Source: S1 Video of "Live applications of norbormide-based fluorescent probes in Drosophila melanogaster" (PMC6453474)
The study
The authors test two fluorescent dyes made from norbormide (a rat toxicant), one green (NRB-MC009) and one red (NRB-ZLW0047), on dissected, living third-instar Drosophila larvae, to see how they behave as probes for live confocal imaging and feeding assays.

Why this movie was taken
It is the time course for the green dye in body wall muscle; a companion movie does the same for the red dye. The larva is w[1118] (no fluorescent transgene), opened along the dorsal midline and kept in hemolymph-like HL3 saline. The only colour, green, is NRB-MC009 itself, norbormide linked to BODIPY FL; there is no separate marker for any cell structure. The paper's standard working concentration is 500 nM; it is not restated for this movie. Single panel, confocal, one image every 5 s for about 5 min; the printed clock runs from 00:10 to 04:25 (min:s) in the usable frames. The exact moment of dye addition relative to the clock is not stated. Scale bar 20 µm.

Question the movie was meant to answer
Does the dye signal in living larval muscle change over these minutes, how fast, and where in the tissue?

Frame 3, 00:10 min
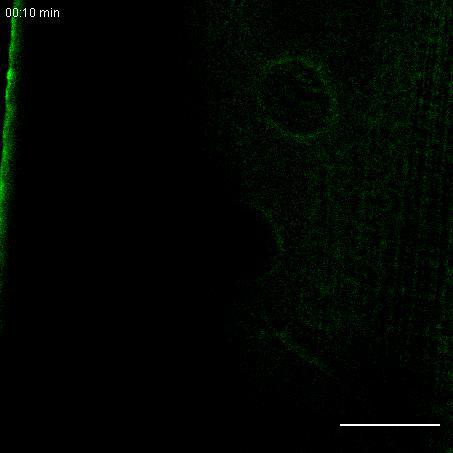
A larval body wall muscle is a single giant syncytial fibre. Contractile myofibrils fill its interior, wrapped by sarcoplasmic reticulum (SR) that releases and recaptures calcium, with mitochondria supplying ATP; large polyploid nuclei lie near the surface, their envelopes continuous with the ER. NRB-MC009 is a lipophilic small molecule, so it probably crosses the plasma membrane passively and partitions into internal membranes. In mammalian cells this same probe labels ER, mitochondria, Golgi and lipid droplets but not the plasma membrane, and its entry does not need dynamin-dependent endocytosis (PMC6168047). The movie asks how quickly, and where, living muscle takes up the dye.

At 00:10 the fibre holds little dye, but some has already entered: an oval ring about 15 µm across, the size of a muscle nucleus, stands slightly above the sarcoplasm, as expected if dye sits in the nuclear envelope and surrounding ER. The nucleoplasm is largely unlabelled apart from faint internal texture. A partial arc where the labelled area ends may be a second nucleus. Faint lengthwise and crosswise patterning deeper in the fibre suggests SR or mitochondria aligned with the myofibrils, though the signal is near noise. Beyond a wide dark strip a thin line is already much brighter. It could be this fibre's own edge or the edge of another muscle, so loading is uneven from the start, or the line simply lies better in focus.

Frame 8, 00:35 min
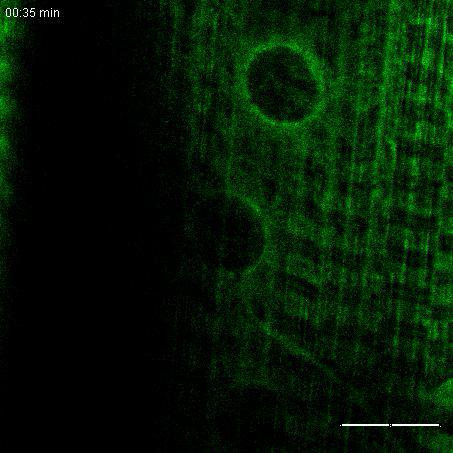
The muscle fibre is loading dye quickly, with no plateau by 00:35. The first nucleus's rim brightens more than threefold from 00:15, in step with the surrounding sarcoplasm, while its nucleoplasm stays much dimmer. That fits a lipophilic probe partitioning into the nuclear envelope and perinuclear ER, with little affinity for chromatin. The marginal arc is now clearly a second nucleus, its rim labelled on the side facing the brighter sarcoplasm.

Between the nuclei and deeper in the fibre, the faint texture resolves into a lattice of lengthwise strands and crosswise bands, about 8 µm apart, around dark blocks. Probably dye is filling SR and mitochondria packed between myofibrils, leaving the contractile filaments unstained at sarcomere-like intervals; relaxed third-instar sarcomeres measure about 8.5 µm (PMC12063666). The dye alone cannot tell the two organelles apart.

The fibre shifts about 3.5 µm, mostly in the first 5 s, and the bright line beyond the dark strip blurs into a broader band, so focus is changing too. Drift may reveal extra detail, but the progressive rise at a persistently visible nuclear rim supports real uptake.

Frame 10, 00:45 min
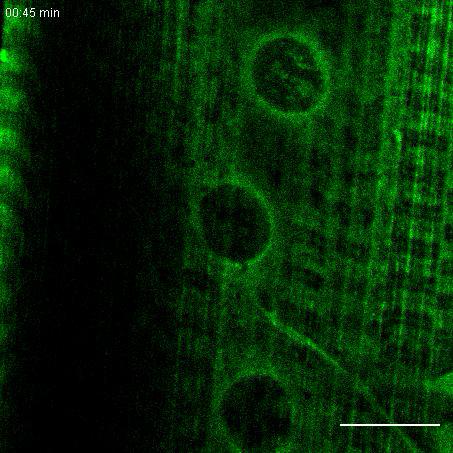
Dye keeps accumulating through the fibre, and more of its architecture can now be read. The second nucleus shows a nearly complete rim and a third appears further along, giving a row of similar-sized nuclei. Their rapid appearance probably owes as much to focus as to uptake: nuclei and sarcoplasm shift together by about 2 µm, without obvious shortening. The second nucleus's earlier one-sided rim was therefore probably sectioning, not selective labelling.

Inside the first nucleus, folded, patchy signal is clearer while its rim hardly brightens. Dye may be reaching chromatin or nucleolar material, weakening the earlier idea of little chromatin affinity, or the section may be grazing envelope folds.

The bright band beyond the dark strip now shows crossbands roughly 8 µm apart, close to a relaxed larval sarcomere, so it is muscle. The strip itself begins to show very faint lengthwise strands, which suggests that the band is this fibre's own edge, although a neighbouring muscle is still possible. A sharpening oblique strand crosses the fibre independently of the myofibrils; it is probably a fine tracheal or nerve branch on the surface.

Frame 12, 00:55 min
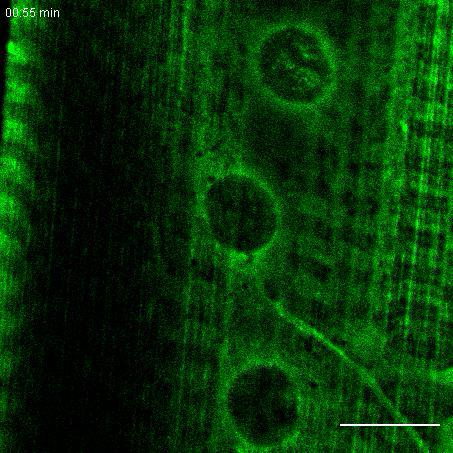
Dye goes on accumulating: the rims of the second and third nuclei gain another third to a half, and dye faintly reaches the dark strip. Fine lengthwise strands now run through it, so it is weakly labelled, myofibril-packed muscle, and the bright banded structure beyond it is most likely this fibre's own edge, with unlabelled background outside. Signal fading inward from that edge would fit dye entering through exposed membrane, although tilt of the optical section could look similar.

All three nuclei stay darker inside than at their rims and keep their spacing as they move together by about 2 µm, so this is drift rather than contraction. The first nucleus's folded internal structure brightens while its outline stays full-sized, which argues against a grazing section and favours dye binding chromatin, nucleolus or infolded envelope.

The oblique strand now runs continuously over the lattice beside a diffuse patch. It remains a probable tracheal or nerve branch, with better focus adding to dye uptake.

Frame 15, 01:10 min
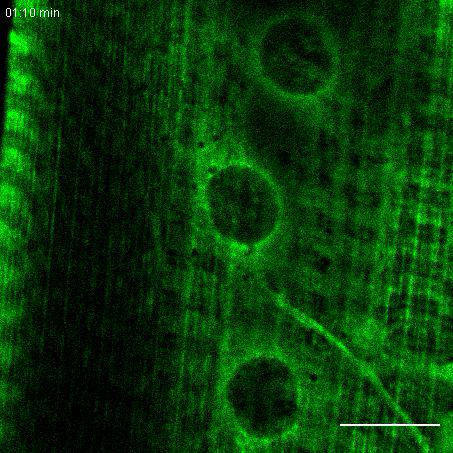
The muscle goes on taking up dye over these 15 seconds around the second and third nuclei, while the first nucleus dims, so the optical plane is probably tilting as well. The second and third nuclear rims gain about a fifth, the sarcoplasm capping the second nucleus gains more than a third, and the dim, myofibril-rich region roughly doubles from a very low level. Around the first nucleus and the nearby lattice, signal weakens mostly between 01:05 and 01:10. Dye leaving one area as it enters another would be unlikely to act this abruptly. All three nuclei move together by about 1.5–2 µm with their spacing preserved, again arguing against contraction.

The first nucleus's folded ribbon stays distinct until 01:05, then largely fades while the outline remains full-sized. It is therefore probably a structure of limited depth inside the nucleus, perhaps chromosomal or nucleolar; its earlier brightening may have been partly focus rather than binding.

The labelled halo around the second and third nuclei is consistent with perinuclear ER and mitochondria. Small round spots there exclude dye; their identity is unknown, but lipid droplets seem less likely because this probe stains them in mammalian cells (PMC6168047).

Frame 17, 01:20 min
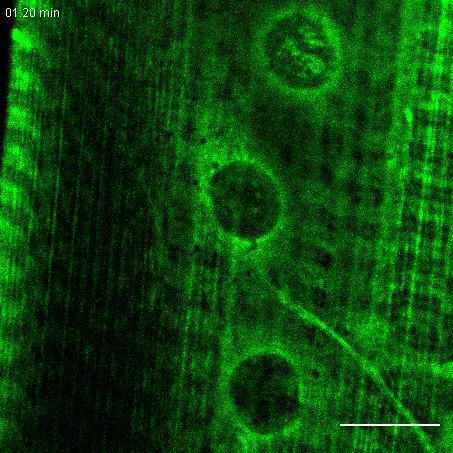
The first nucleus still contains its folded, labelled structure. It is almost invisible at 01:10, faint at 01:15, then a distinct, granular ribbon at 01:20, while the nuclear outline keeps its size. The nucleus's rim brightens by more than half in the same 5 s step, and its interior more than doubles. Such an abrupt, joint recovery fits the nucleus moving back into the optical section better than dye leaving and rebinding, so the earlier fading was not dye loss. A coiled polytene-like chromosome, nucleolar material or infolded envelope could each look like this, and the dye alone cannot decide.

Uptake continues meanwhile. The second and third nuclear rims, which show no such jump, gain only about a tenth or less, but the dim, myofibril-rich region gains roughly 40 per cent and its strands sharpen. In the sarcoplasm beside the first two nuclei, the lattice strengthens and membranes, probably SR and mitochondria, outline dark myofibril blocks further along the fibre. The well-loaded perinuclear membranes are thus filling more slowly, in relative terms, than the dim region, though focus change contributes here too. All three nuclei move together by about 1 µm, again without evident shortening.

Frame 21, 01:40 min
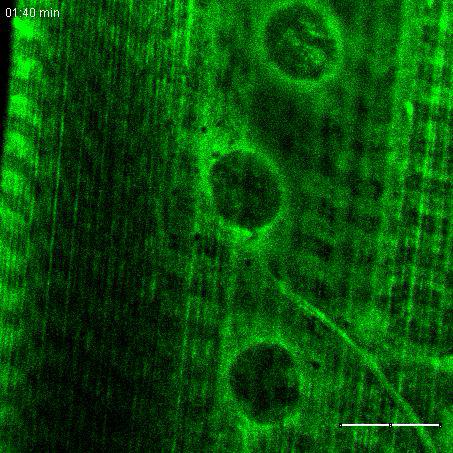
The muscle takes up a little more dye, most clearly in membrane-rich sarcoplasm around the second nucleus and along neighbouring myofibrils. The perinuclear cap and lengthwise strands strengthen mainly by 01:25, then gain little more. Myofibrils are largely displaced around a nucleus, leaving room for ER and mitochondria, so a thick cap there probably reflects dense membrane rather than a separate entry route. The early step could still include focus change, but the later near-steady signal suggests that loading here is slowing.

The dye-excluding spots beside this nucleus persist and travel with it, so they are real, stable bodies; vacuoles or other aqueous compartments are possible. The first nucleus keeps its folded internal structure, somewhat weaker by 01:40, while the other nuclei remain mostly dark inside.

Nuclei, the banded edge and the oblique strand all shift about 2 µm together. Nuclear spacing is unchanged and edge bands stay roughly 7.5–8 µm apart, which argues against measurable contraction.

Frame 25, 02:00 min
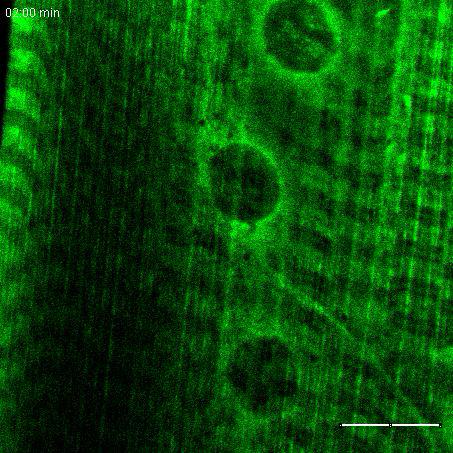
The fibre's main change comes abruptly at 02:00, as the optical section shifts away from superficial structures and passes through more of the myofibril layer. The oblique strand stays sharp until 01:55, then loses about a third of its contrast and becomes a thin, interrupted line. The third nucleus also loses its crisp rim, as if cut nearer its cap, while lengthwise strands beside it persist or sharpen. In the same step the second nucleus's rim weakens on the side away from the lattice, and the sarcoplasm capping it dims. Dye loss would not explain this combination. It supports the strand being a fine tracheal or nerve branch lying over the fibre.

The lattice between the first two nuclei and the far myofibrils brightens slightly, mostly in the same step, so any further uptake into SR or mitochondria is small and cannot be separated from refocusing. The second nucleus keeps its rim on the lattice side, and spacing hardly changes during a shift of about 1.5 µm, again without evident contraction.

A bright, rod-like body about 2.5 µm long is clear by 01:50, some 13 µm from the first nucleus's edge, and heads across the fibre toward that nucleus at about 0.4 µm/s while the tissue drifts along its length. It is probably unattached material rather than part of the myofibrils, though an organelle is possible.

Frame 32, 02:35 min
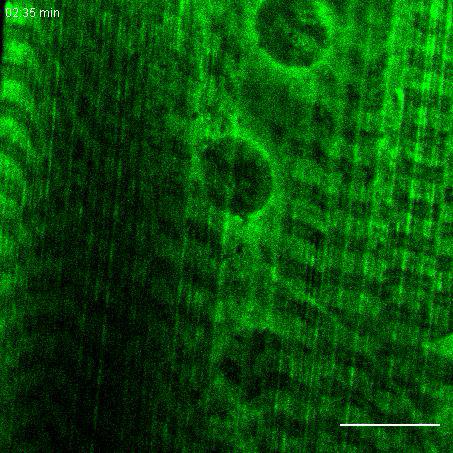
The fibre's myofibril lattice is now its clearest labelled feature, from about 02:25 on the side beyond the first two nuclei, where membrane-rich strands and crossbands outline dark blocks more sharply. Dye may still be entering SR and mitochondria, but much of the gain looks like refocusing: over the same steps the already thinned oblique strand fades a little more, the third nucleus's rim dissolves among lengthwise strands, the second nucleus's rim weakens further on the side away from the lattice, and the first nucleus's folded ribbon becomes less distinct. The strand's independent fading still supports a separate structure overlying the fibre.

The small labelled body keeps to a nearly straight course at about 0.5 µm/s, changing apparent shape, and reaches the first nucleus's rim by about 02:20–02:25. Beyond that it is only a faint spot along the same line, near the middle of the nucleus by 02:35, as if it were passing over or under the nucleus outside the focal plane. The nucleus does not deform or move with it. A loose particle, drifting or motile, on the surface is more likely than an organelle, but deeper transport cannot be excluded.

Edge bands stay about 8 µm apart as the tissue drifts roughly 2 µm, so contraction remains unlikely. The second nucleus still excludes most dye.

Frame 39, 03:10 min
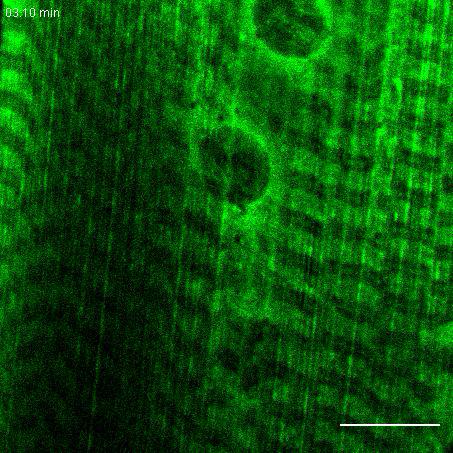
The muscle loads dye only slowly now. The lattice beside the second nucleus and the first nucleus's rim gain less than a tenth, the second rim still less, while the dim, myofibril-rich region gains nearly a fifth. The gains are small but steady, so the best-labelled membranes may be nearing a plateau before the dim region does; bleaching or focus change could distort the comparison.

At the third nucleus, the remaining outline gradually breaks into dark patches while lengthwise strands nearby extend and sharpen. Since larval muscle nuclei lie near the surface, the section is probably passing out of this nucleus into underlying myofibrils. The first nucleus keeps a firm rim, the second keeps one on its lattice side, and both stay mostly dark inside, so the nuclei have probably not disintegrated, and the plane is tilted.

A small bright body appears at the far rim of the first nucleus at 02:55 and moves away from it, beyond the rim by 03:10. It lies on the line of the earlier travelling body and arrives when that body would, so it is probably the same one, having crossed over or under the nucleus without disturbing it. A separate hooked structure in the lattice, in contrast, stays fixed to the myofibrils; it could be a membrane fold or a fine tracheal or nerve ending. The tissue drifts about 2 µm with bands still about 8 µm apart, showing no measurable contraction.

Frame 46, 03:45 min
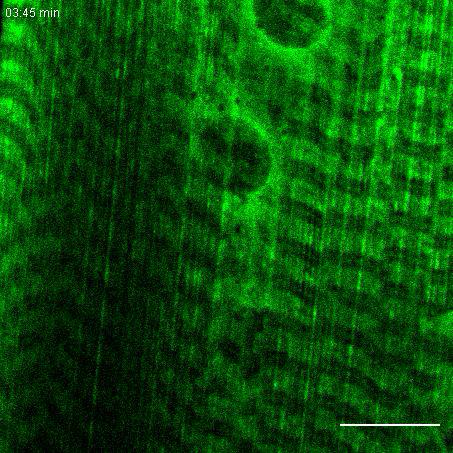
The muscle's well-labelled membranes hold their dye load nearly steady. Neither the perinuclear sarcoplasm nor the myofibril lattice brightens beyond frame-to-frame flicker, and the dim region gains only a few per cent. NRB-MC009 may be approaching balance with the bath in these membranes, though in a mammalian cell line at 100 nM its signal took about 30 min to plateau (PMC6168047), so a slow second phase or bleaching could be hidden here.

The second nucleus changes little. Its rim stays firm on the side facing the lattice; on the opposite side, where the rim has been weak since the focal shift at 02:00, it fades slightly more among straight lengthwise strands, and a faint strand still crosses the dark interior. The section therefore remains partly off this nucleus, as at the third, whose dark patches persist among the strands. The first nucleus keeps a sharp rim, consistent with a tilted plane rather than nuclear breakdown.

Beside the second nucleus, bright crossbands show fine lengthwise striping, probably SR or mitochondria between individual myofibrils. The hooked structure and dye-excluding spots drift about 2 µm with the nuclei; crossband spacing is essentially unchanged, so the fibre shows no measurable contraction.

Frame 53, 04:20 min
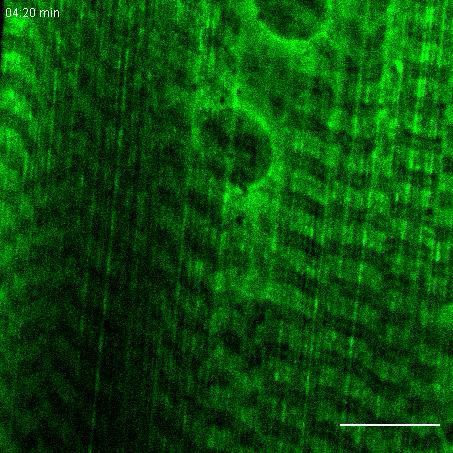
The muscle's best-labelled membranes stay near their plateau. From 03:45 to 04:20, neither the perinuclear cap nor the crossbands gain signal beyond flicker, and the first nucleus's rim and some lengthwise strands end slightly dimmer. Bleaching or refocusing could explain the slight dimming, so it is not evidence of dye release. The dim, myofibril-rich region is the exception, still gaining about a tenth. Dye may be reaching this part of the fibre more slowly, or the plane may be moving toward better-labelled material; the fibre as a whole cannot be called equilibrated.

The second nucleus keeps its size, its firm rim toward the lattice and its weak opposite rim, while the faint strand still divides its dark interior, so the plane moves little here. The third nucleus's dark patches are now hard to tell from myofibril blocks.

All structures drift about 2 µm together and crossbands stay about 8 µm apart, so the loaded fibre does not measurably contract. NRB-MC009 did contract rat artery rings at 40 µM (PMC6168047), so its apparent lack of effect here is a weak test if the dye was used at the usual, much lower dose. Standard high-magnesium HL3 may also damp activity, since magnesium blocks calcium channels (PMC11699522).

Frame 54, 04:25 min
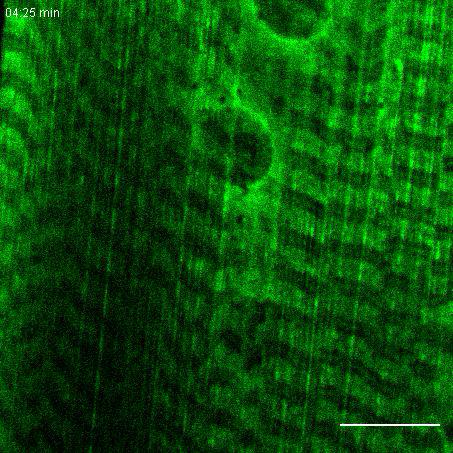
The muscle does not visibly change in these last 5 seconds, so the near-plateau holds to the end of the record. The first two nuclear rims, the perinuclear sarcoplasm and the crossbands keep their signal and positions, and the slightly crisper striping beside the second nucleus is no larger than flicker. The sarcomere pattern stays put, with no twitch.

Taken together, NRB-MC009 brings the field to about two-thirds of its final brightness by 01:00 and close to it by about 01:30, then loading slows in the best-labelled membranes while the dim, myofibril-rich region goes on gaining until late in the record. True uptake kinetics remain uncertain, because the time of dye addition is unknown and focus drift and bleaching contribute. Dye concentrates around nuclei and in the lattice between myofibrils, consistent with nuclear envelope, ER/SR and mitochondria, while most of the nuclear interior stays dim. Separating those organelles would need co-labelling.

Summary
Larval body wall muscle is a syncytial fibre in which myofibrils are interleaved with SR and mitochondria, and ER surrounds superficial nuclei. NRB-MC009, a lipophilic molecule, probably crosses the plasma membrane and partitions into these membranes. At 00:10 the fibre holds little dye, and a faint rim marks one nucleus. By 00:55 three nuclei with labelled rims and darker interiors lie beside a lattice of strands and crossbands, although focus helped reveal them. The field reaches about two-thirds of its final brightness by 01:00 and close to it by about 01:30. At 02:00 the plane shifts abruptly: the overlying oblique strand thins, and rims weaken at the third nucleus and on one side of the second. Some of the later sharpening of the lattice is therefore refocusing. From 03:10 to 04:25 the perinuclear and lattice signal is nearly steady, while a dim, myofibril-rich region toward the fibre's edge still brightens slowly. The tissue drifts nearly 20 µm overall, but nuclear spacing and the roughly 8 µm crossbands hold, so no measurable contraction appears. Relaxed third-instar sarcomeres are about 8.5 µm long (PMC12063666).

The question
The movie answers this partly. The signal clearly changes: 00:10 against 00:55 shows most of the rise, 01:30 completes most of the rest, and 03:10 against 04:25 is a near plateau around the nuclei and in the lattice. Fast loading therefore takes about a minute and a half on this clock. The dim region fills more slowly and is still gaining late in the record. Dye is strongest around nuclei and in the membrane-rich lattice, while nuclear interiors and dark myofibril blocks stay dimmer. The plateau may not be full equilibrium: in a mammalian cell line at 100 nM this probe was detectable within 60 s but took about 30 min to level off (PMC6168047), and in the companion movie the other dye is still rising at the end. True kinetics remain uncertain because dye addition is not timed, the first two frames are blank and the focal plane shifts; bleaching could mask slow uptake. Without co-labels, ER/SR cannot be separated from mitochondria, and one fibre cannot show how typical this is.

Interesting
1. The first nucleus contains a folded, labelled ribbon (00:55, 01:40), less evident in its neighbours, that fades and returns within 10–15 s as the plane moves. It could be polytene-like chromosome, nucleolus or infolded envelope. Chromatin in intact live larval muscle nuclei is mostly peripheral (PMC10047284), so a ribbon in the interior is not simply expected chromatin. I am confident that it is real, but not of its identity; sectioning may explain the difference between nuclei. Z-stacks with a DNA dye, fibrillarin and lamin markers would test this.

2. Small dye-excluding spots travel with the second nucleus from 00:55 to 04:25. They are stable bodies, perhaps vacuoles or another aqueous compartment; lipid droplets are less likely because the probe stains them in mammalian cells (PMC6168047). I am fairly sure they exist, but unsure what they are. Endolysosomal and lipid-droplet markers would help.

3. The region between the banded edge and the nuclei starts almost unlabelled, brightens later than the areas on either side and is still gaining late in the record. It may lie deeper and receive dye more slowly, contain less membrane between its myofibrils, or be changing focus. My confidence in the slow gain is fair, in its cause low. Z-stacks over a longer timed incubation, with SR and mitochondrial reporters, could distinguish these explanations.

4. A labelled body about 2.5 µm long crosses the fibre at about 0.4 µm/s. It meets the first nucleus near 02:20 and is only a faint spot while crossing it. A bright body emerges at the opposite rim at 02:55, probably the same one. The undisturbed nucleus suggests a particle passing over or under it, perhaps loose on the surface. Faster z-stacks would show its depth.

